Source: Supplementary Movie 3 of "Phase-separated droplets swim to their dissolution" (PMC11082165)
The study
The authors work in vitro, without cells, on liquid droplets rich in bovine serum albumin (BSA), formed by mixing BSA with the polymer PEG 4k. They test how chemical reactions in and around droplets affect their behaviour. "Active" droplets contain the enzyme urease, which converts urea supplied in the surrounding dilute phase to ammonia and carbon dioxide; "passive" droplets have no enzyme.

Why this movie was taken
To follow a large active droplet (tens of µm in radius) over a longer time while the reaction runs. Confocal fluorescence. Red is most likely rhodamine-B, which concentrates in droplets; green, appearing yellow over red, is most likely 0.2 µm tracer particles that show internal flow. The file opens with a title card. A later section shows the image on the left, centred on one droplet with a dashed white outline, and on the right a plot of droplet radius (µm) against time (s), with on-screen text. Surface coating, exact concentrations and frame interval are not stated for this movie; no scale bar is visible in the frame checked.

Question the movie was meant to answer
How does a large reacting droplet behave over several minutes?

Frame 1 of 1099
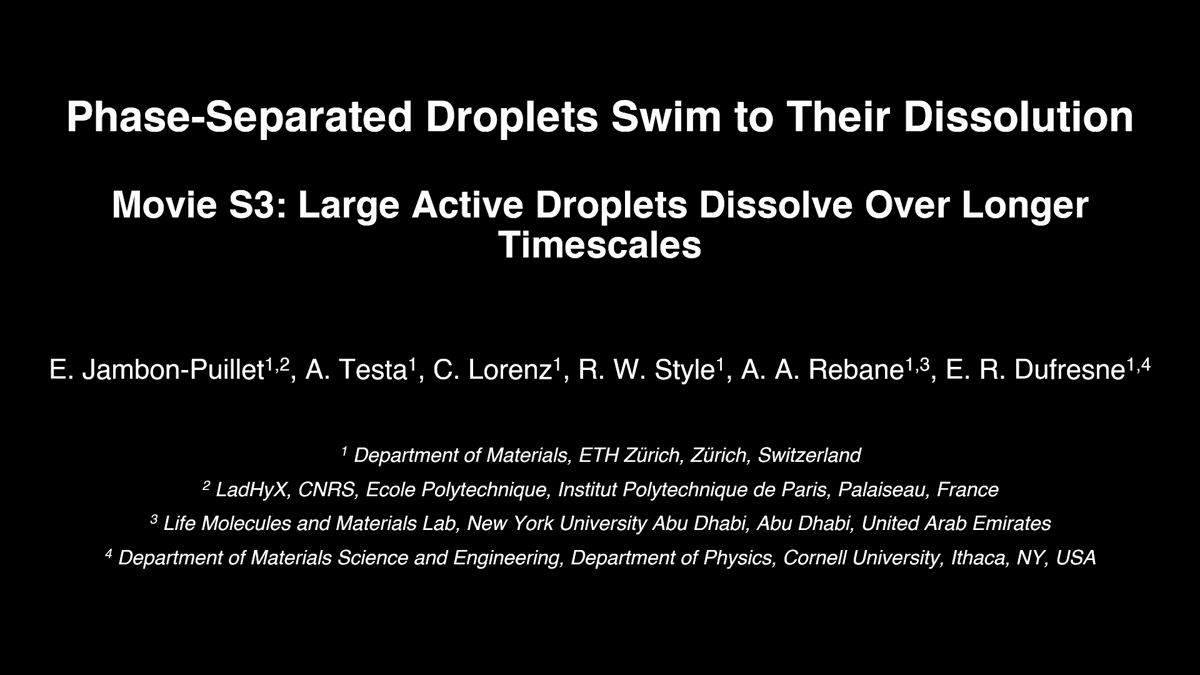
The system is a cell-free mimic of an enzyme-bearing condensate. PEG crowds BSA out of solution by depletion, so the protein collects into dense liquid droplets surrounded by a PEG-rich, protein-poor phase. In an active droplet, urease consumes urea that diffuses in from outside and releases ammonia and carbon dioxide. Ammonia takes up protons, so the reaction should raise the pH in and around the droplet. BSA, with an isoelectric point near pH 4.7, then carries more negative charge, and its molecules probably repel each other more strongly, weakening the condensed phase. Uneven product around the droplet could also make interfacial tension uneven and drive Marangoni flow, which the tracer particles would reveal.

The experiment asks whether a large droplet holds its volume while reacting or loses protein to its surroundings. Size matters because urea enters through the surface while enzyme fills the volume, so substrate supply may limit the core.

The droplet's state cannot yet be judged: this frame is only a title card, with no droplet, tracer or radius reading. The card announces that large active droplets dissolve over longer timescales. That is the authors' conclusion, to be tested against the radius curve; a passive control would be needed to attribute any loss to urease.

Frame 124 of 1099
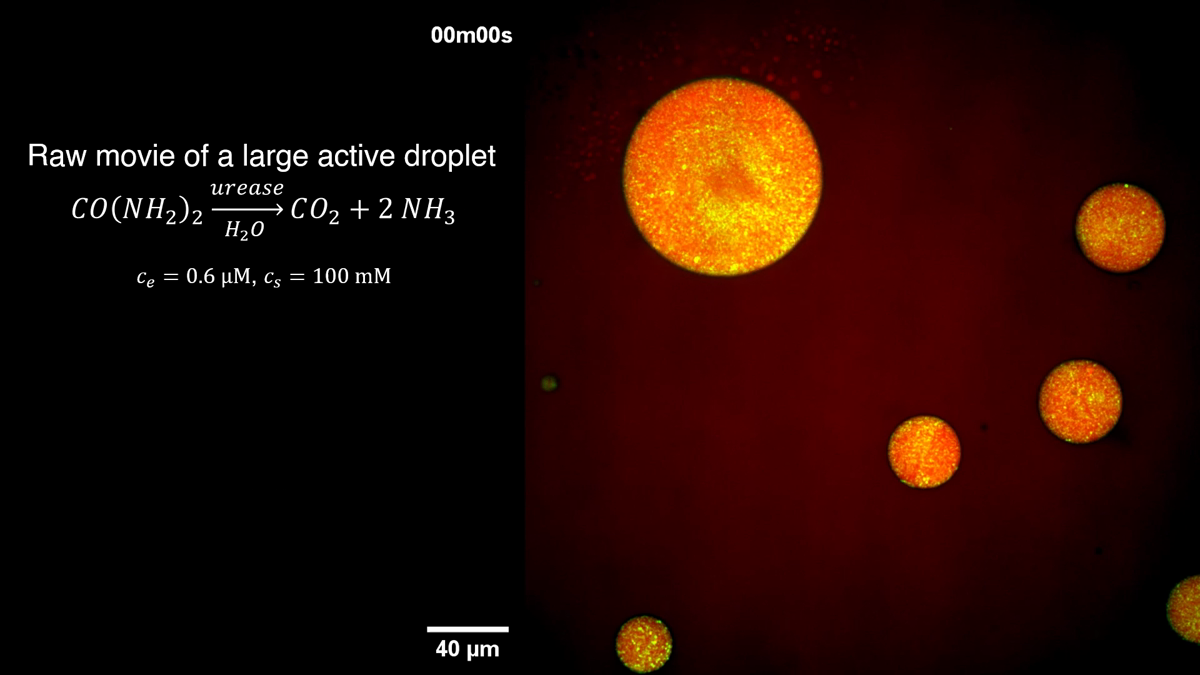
At the movie's zero time, BSA is still firmly condensed: six larger droplets hold rhodamine-B far above the surrounding PEG-rich phase and have smooth, round outlines, as expected for liquid under interfacial tension. The largest has a radius of about 49 µm by the scale bar, its whole neighbours about 13–22 µm. It therefore holds more than ten times the volume of any of them but has the least surface per volume for urea entry and protein loss. Urease is given as 0.6 µM and urea as 100 mM, so substrate is abundant outside, though the large droplet's core may still be undersupplied.

Tracers fill the large droplet unevenly, with a poorer patch near its centre, and form a band in one small neighbour. Internal circulation could sort them this way, but so could incomplete mixing; one time point cannot show flow. Faint rhodamine-bearing specks beside the large droplet are probably tiny protein-rich droplets, of unknown origin. Dissolution cannot yet be judged.

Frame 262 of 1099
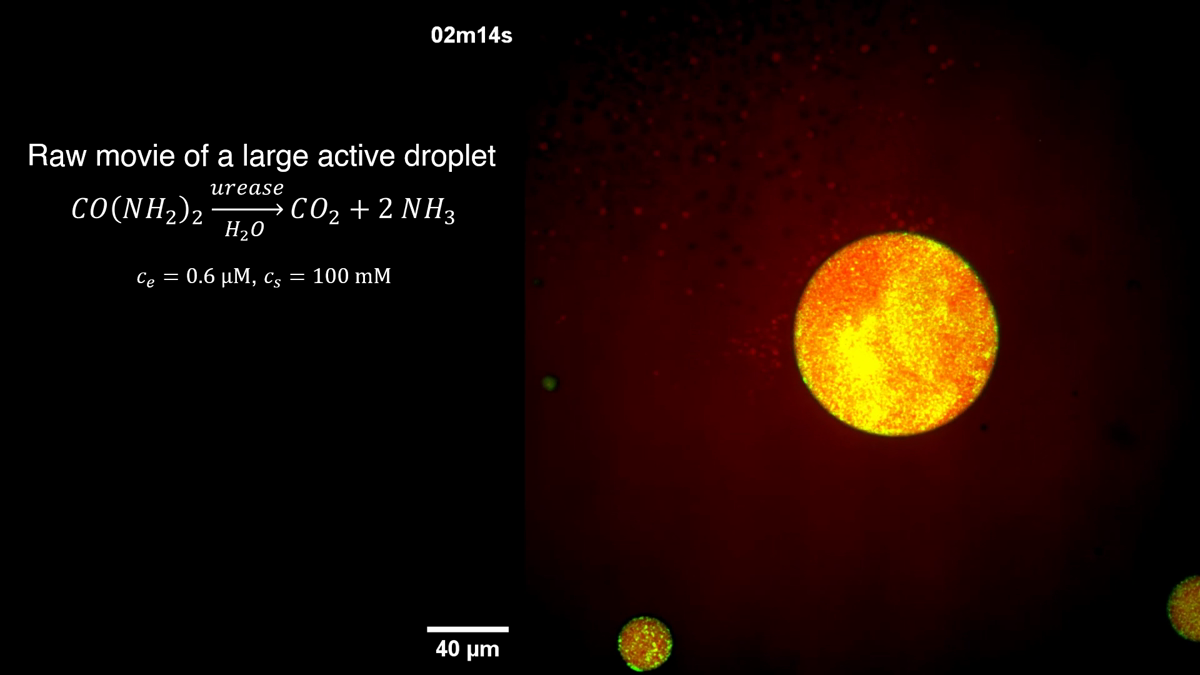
The large droplet swims toward its neighbours and fuses with three of them in turn, at about 80, 118 and 130 s. At the second and third contacts a broad neck opens, the small droplet's contents pour in, and the outline rounds up within seconds, as liquid under interfacial tension should.

Its centre travels about 115 µm in 134 s, while the droplet at the lower edge stays put, ruling out bulk drift. Speed is uneven: about 0.8 µm/s at first, 1.3 µm/s just before the first contact, then 0.4 µm/s for some ten seconds after it. The neighbours rush in too, the last at nearly 3 µm/s, so attraction is mutual. Marangoni flow is the likely engine: more product between the droplets makes interfacial tension uneven, and the interface drags fluid along. Tracers keep rearranging inside, which favours circulation.

Radius slips from about 48.5 to 46.3 µm before the first fusion, then reaches about 49 µm. The starting volumes would give about 51.5 µm, so fusion hides roughly 13% loss, assuming spheres cut near their equators.

Rhodamine-bearing specks trail the path, suggesting shed or re-condensed protein. Dark spots also appear there; their nature is unclear.

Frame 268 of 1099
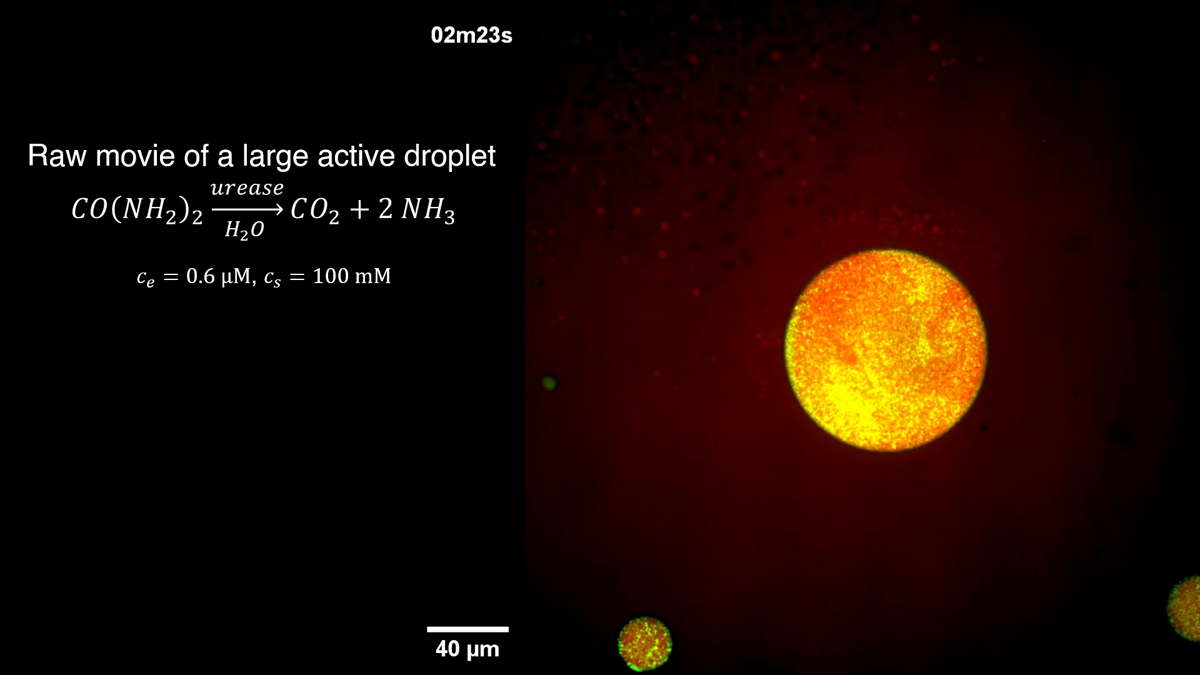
The large droplet is still driving itself, with fluid inside it streaming forward. Its centre moves about 9 µm in 9 s, roughly 1 µm/s, and its heading now bends roughly toward the stationary neighbour at the lower edge. A dense tracer patch advances toward the leading side faster than the droplet itself, gaining roughly 15 µm on it. This now gives an interior flow direction: forward through the middle, as expected for a Marangoni swimmer whose surface moves rearward. That return flow is not resolved, so the mechanism remains probable. The turn suggests the product gradient has shifted, perhaps because the neighbour also releases ammonia.

Rhodamine-bearing specks become more numerous just behind the receding edge, while the cluster on the left flank thins out. Fresh protein-rich droplets may therefore be shed or condense in the wake, although movement through the focal plane could mimic this. The radius stays near 50 µm, so no net dissolution is measurable here.

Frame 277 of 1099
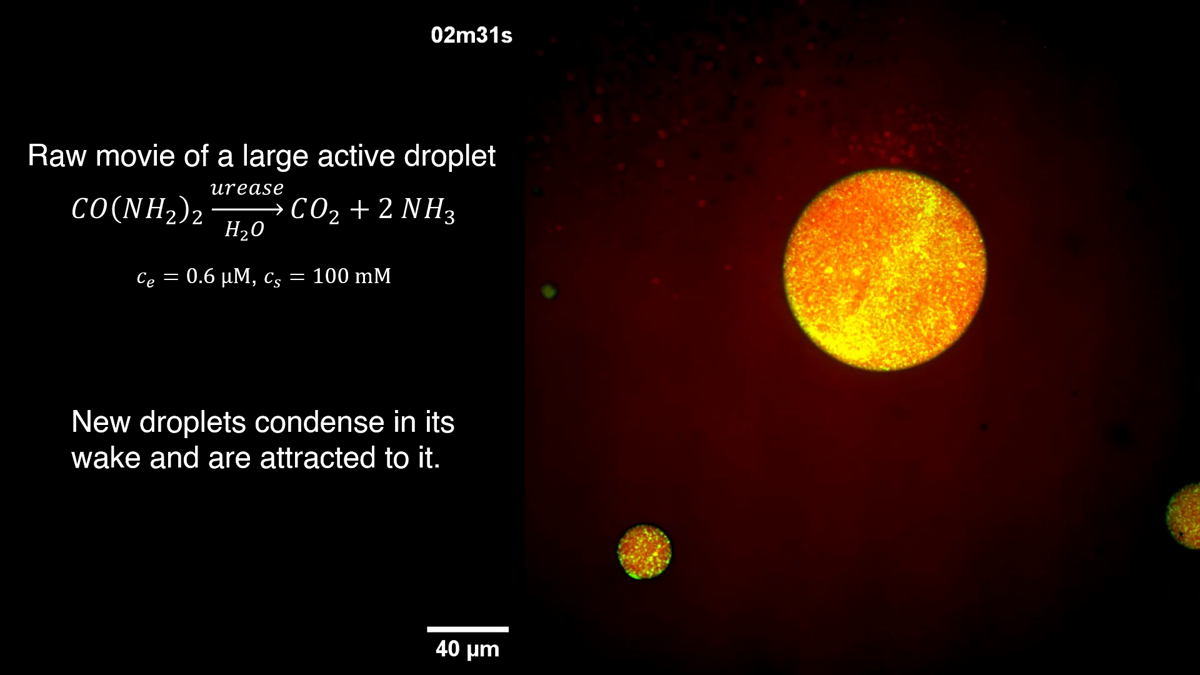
The droplet now appears to draw protein-rich droplets back toward itself. Two rhodamine-bearing specks off its left flank approach it, the nearer at about 1 µm/s and the farther at about 0.5 µm/s, while one still more distant barely moves. That distance-dependent pull fits outside fluid entrained by Marangoni flow, or drift along the product gradient. Specks behind the receding edge become denser and sit closer to it. The authors' caption says they condense in the wake and are attracted; one guess is that BSA released near the alkaline droplet becomes supersaturated as the ammonia disperses.

The microscope field was repositioned, so the apparent backward jump is not swimming. Relative to its neighbours, the droplet still advances about 6 µm in 8 s. It does not head straight for the lower-left neighbour, which weakens my earlier suggestion that the neighbour steers it.

Inside, the dense tracer patch reaches the leading side and spreads along the lower-left rim, supporting forward interior flow. Radius holds near 49 µm, so net dissolution remains unmeasurable.

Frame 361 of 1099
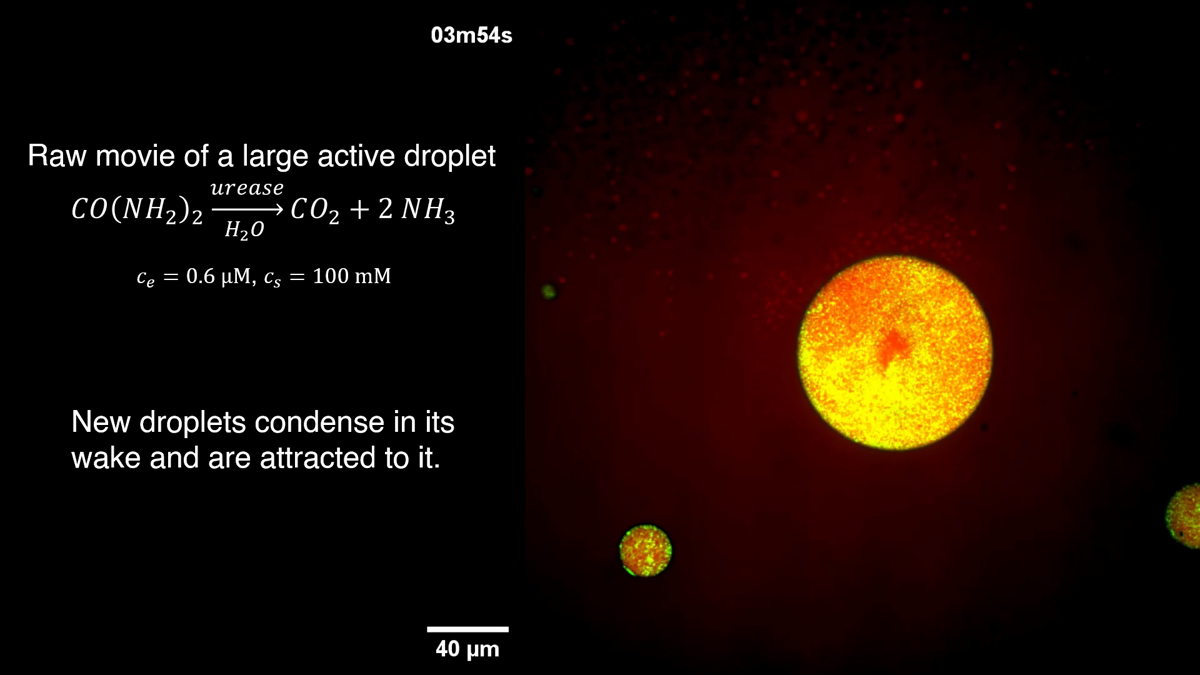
The droplet is now losing protein faster than it gains it. With no large merger to replenish it, its radius falls gradually from about 49 to 47 µm in 83 s, roughly 12% of its volume if it is cut near its equator. Rising pH probably strengthens repulsion between BSA molecules, letting protein leave, though a shift of focal plane could contribute.

It still swims, but at a steady 0.5 µm/s, well below its earlier speed, perhaps because no large neighbour now steepens the tension gradient. It continues past rather than toward the lower-left neighbour, and both visible neighbours stay put.

Inside, tracers stream forward along the axis at about 1–1.5 µm/s, fan out toward the leading side and run back along both flanks at about 0.4 µm/s, the circulation expected of a Marangoni swimmer. A tracer-poor core emerges by 178 s where this stream begins, near the centre. Flow spreads away from it, so fluid probably wells up there from above or below the imaged plane.

Fine protein-rich specks within about 40 µm of the droplet move toward it at about 1 µm/s, faster than it swims, so they follow it; steady renewal would also be needed to keep their number up. Farther back, larger specks stay behind, suggesting that released BSA re-condenses and the resulting droplets grow or fuse.

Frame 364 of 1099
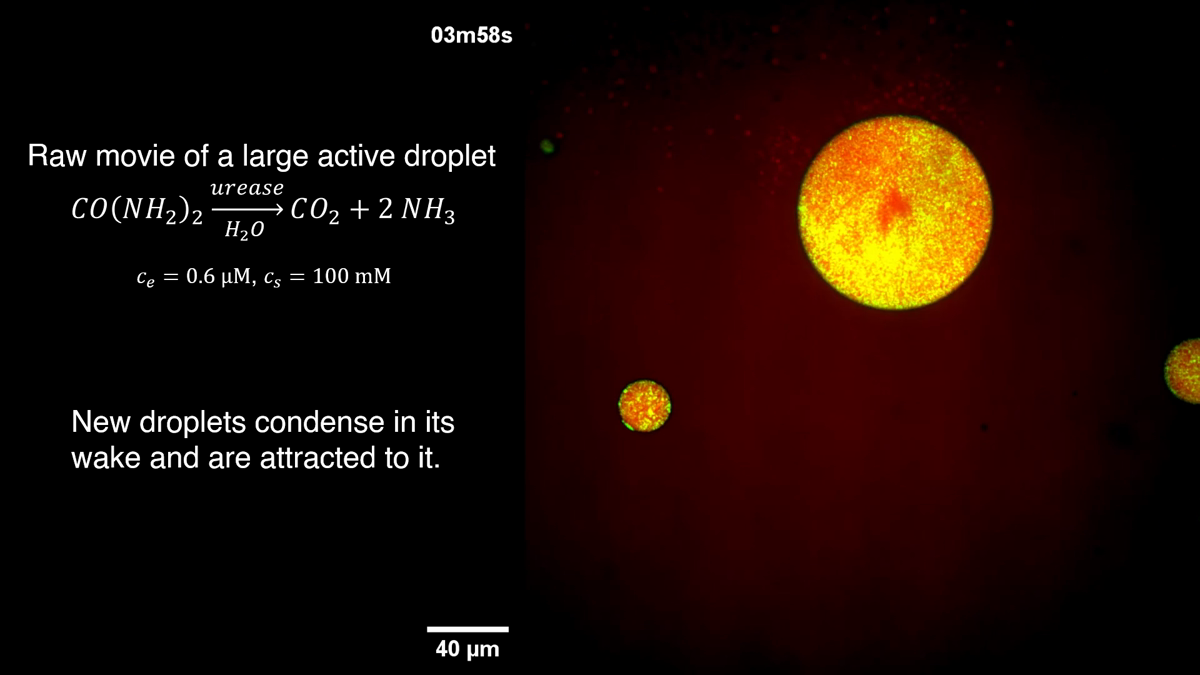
The droplet continues its slow, self-driven advance with no measurable loss of protein. The microscope field was moved again, so its large apparent retreat is not swimming. Measured against its stationary neighbours, it gains only about 2 µm in 4 s, still near 0.5 µm/s, and its radius stays near 47 µm.

The tracer-poor core keeps nearly the same shape and place inside the droplet, although tracers just ahead of it stream forward at about 1 µm/s. The core is therefore not a parcel of fluid carried along; it marks the place where the forward stream starts and tracer-poor fluid is continually resupplied, probably from outside the imaged plane.

Fine protein-rich specks remain behind the trailing edge and off its left flank, but the advance is too small to separate following from renewal. The brief glow at the trailing edge comes from channel misalignment during the field shift, not a burst of released protein.

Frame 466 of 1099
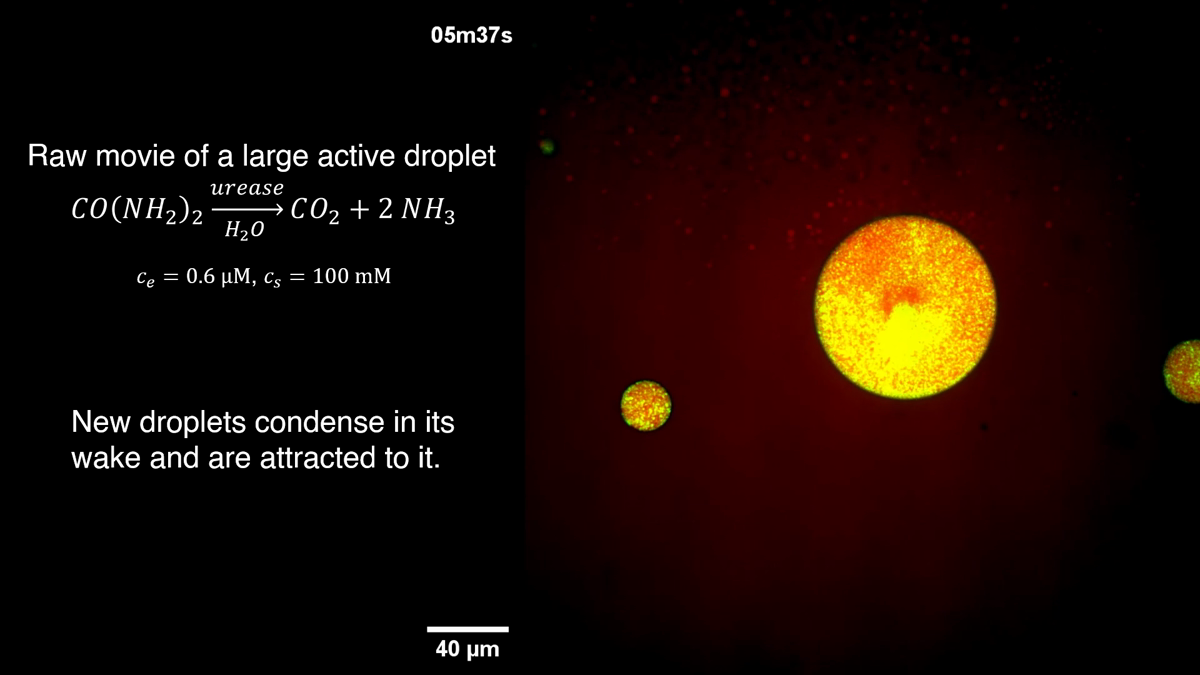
The droplet keeps dissolving: its radius falls from about 47.5 to 44.5 µm in 99 s, close to a fifth of its volume if it is cut near its equator. The smaller left neighbour dissolves too, losing about 0.5 µm of radius, roughly a tenth of its volume, but its surface retreats about five times more slowly. That is opposite to ordinary Ostwald ripening, where small droplets shrink first. A larger reacting volume probably retains more ammonia; in the same system, the pH reached inside urease droplets rises with radius [PMC8560906].

It swims about 46 µm, slowing from roughly 0.55 to 0.4 µm/s, consistent with a weakening tension gradient. Tracers become still denser in the leading half, and the tracer-poor core stays near the centre but bends into an arch around them. Tracers stream forward from the core at about 1 µm/s while those just behind it barely move, so the core sits at a stagnation zone of the circulation. No obvious tracers trail behind, so they mostly stay inside as protein leaves.

Fine protein-rich specks now occupy space the droplet vacated, with larger ones farther back, supporting re-condensation and growth in its wake.

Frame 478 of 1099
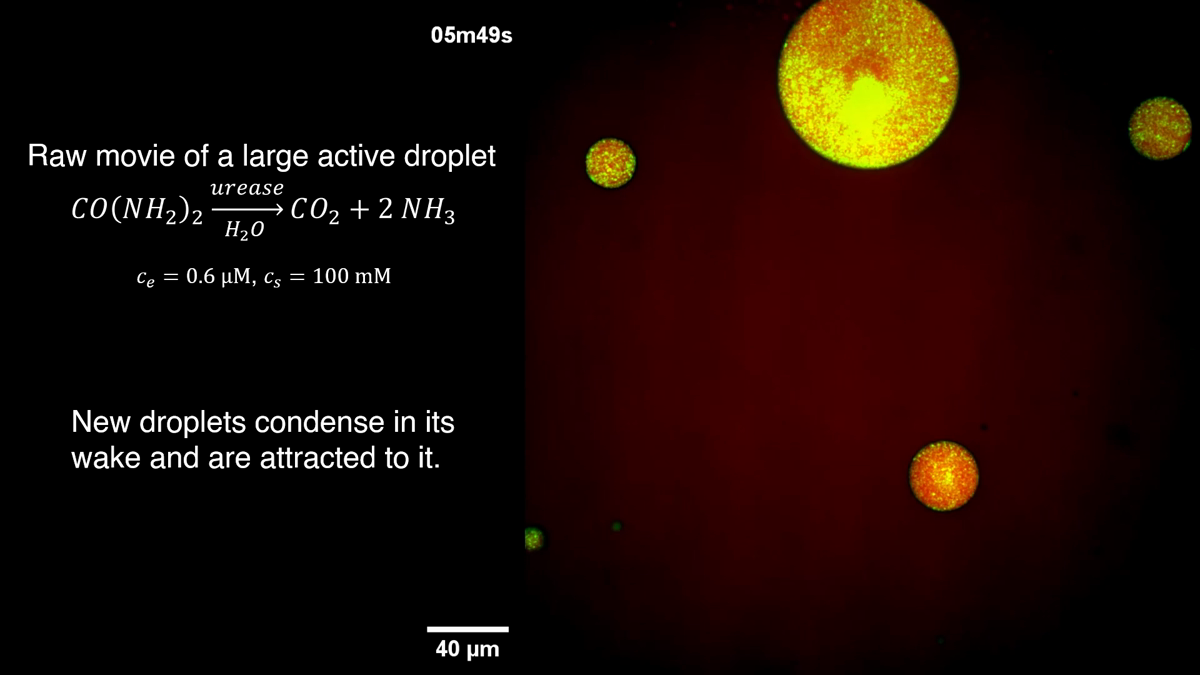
The droplet keeps swimming and pulls newly condensed protein droplets toward its rear left flank. Before the microscope field is moved, the nearest rhodamine-bearing specks on that flank approach at about 1 µm/s, twice the droplet's own speed; one narrows its gap from roughly 15 to 6 µm in 8 s. A farther one moves at about 0.4 µm/s, and those more than 50 µm away hardly move. This strengthens the case for short-range attraction. The nearest specks move inward instead of being swept rearward, so they are probably migrating in the steep product gradient, with entrained flow contributing. No fusion with the large droplet is seen.

The large apparent retreat is the field shift. Against both neighbours, the droplet advances about 6–7 µm in 12 s, so propulsion has not slowed further. Its radius stays near 44 µm and its tracer-poor arch keeps its place, so neither dissolution nor internal rearrangement is measurable. Its rhodamine dims only near the edge of the field. A roughly 17 µm droplet now comes into view ahead, about 135 µm away.

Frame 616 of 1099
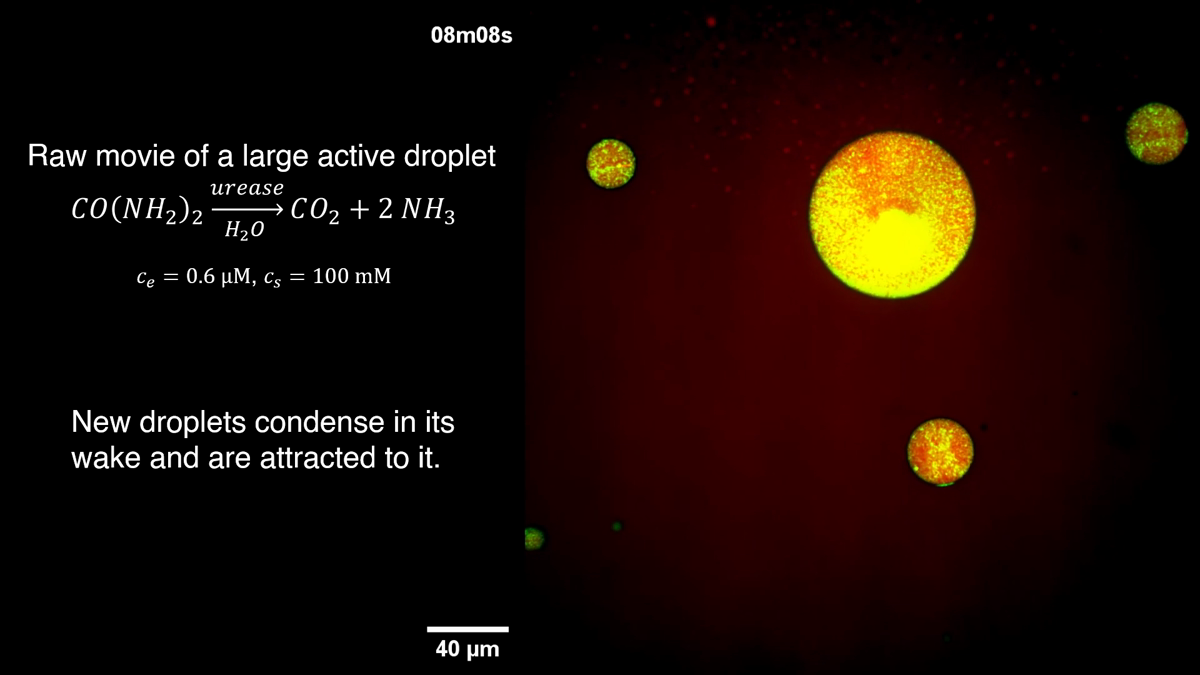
The droplet keeps dissolving as it swims and now begins to draw in a larger neighbour. Its radius falls steadily from about 44.5 to 41 µm in 139 s, roughly a fifth of its volume. The neighbours dissolve as well but more slowly: the 16 µm droplet ahead loses roughly 15% of its volume and the small left one about 6%, so loss still rises with reacting size. It advances about 69 µm at a nearly constant 0.5 µm/s, so shrinkage has not yet weakened propulsion.

The droplet ahead stays put until roughly 400 s, then moves about 12 µm toward it, fastest at the end (about 0.3 µm/s), while the left neighbour stays still. The large droplet also curves toward it, reviving the idea that overlapping product gradients can steer. Tracers in that neighbour form a band pointing at the large droplet and run along it toward that droplet, at about 0.25 µm/s before the neighbour itself moves and over 1 µm/s by the end, while its flanks lag. Its internal circulation therefore starts before it swims.

In the large droplet, the leading tracer patch thins, then re-forms, as the tracer-poor core stretches forward and retracts; internal flow therefore fluctuates. Rhodamine-bearing specks occupy newly vacated space behind it but not ahead, supporting condensation in the wake.

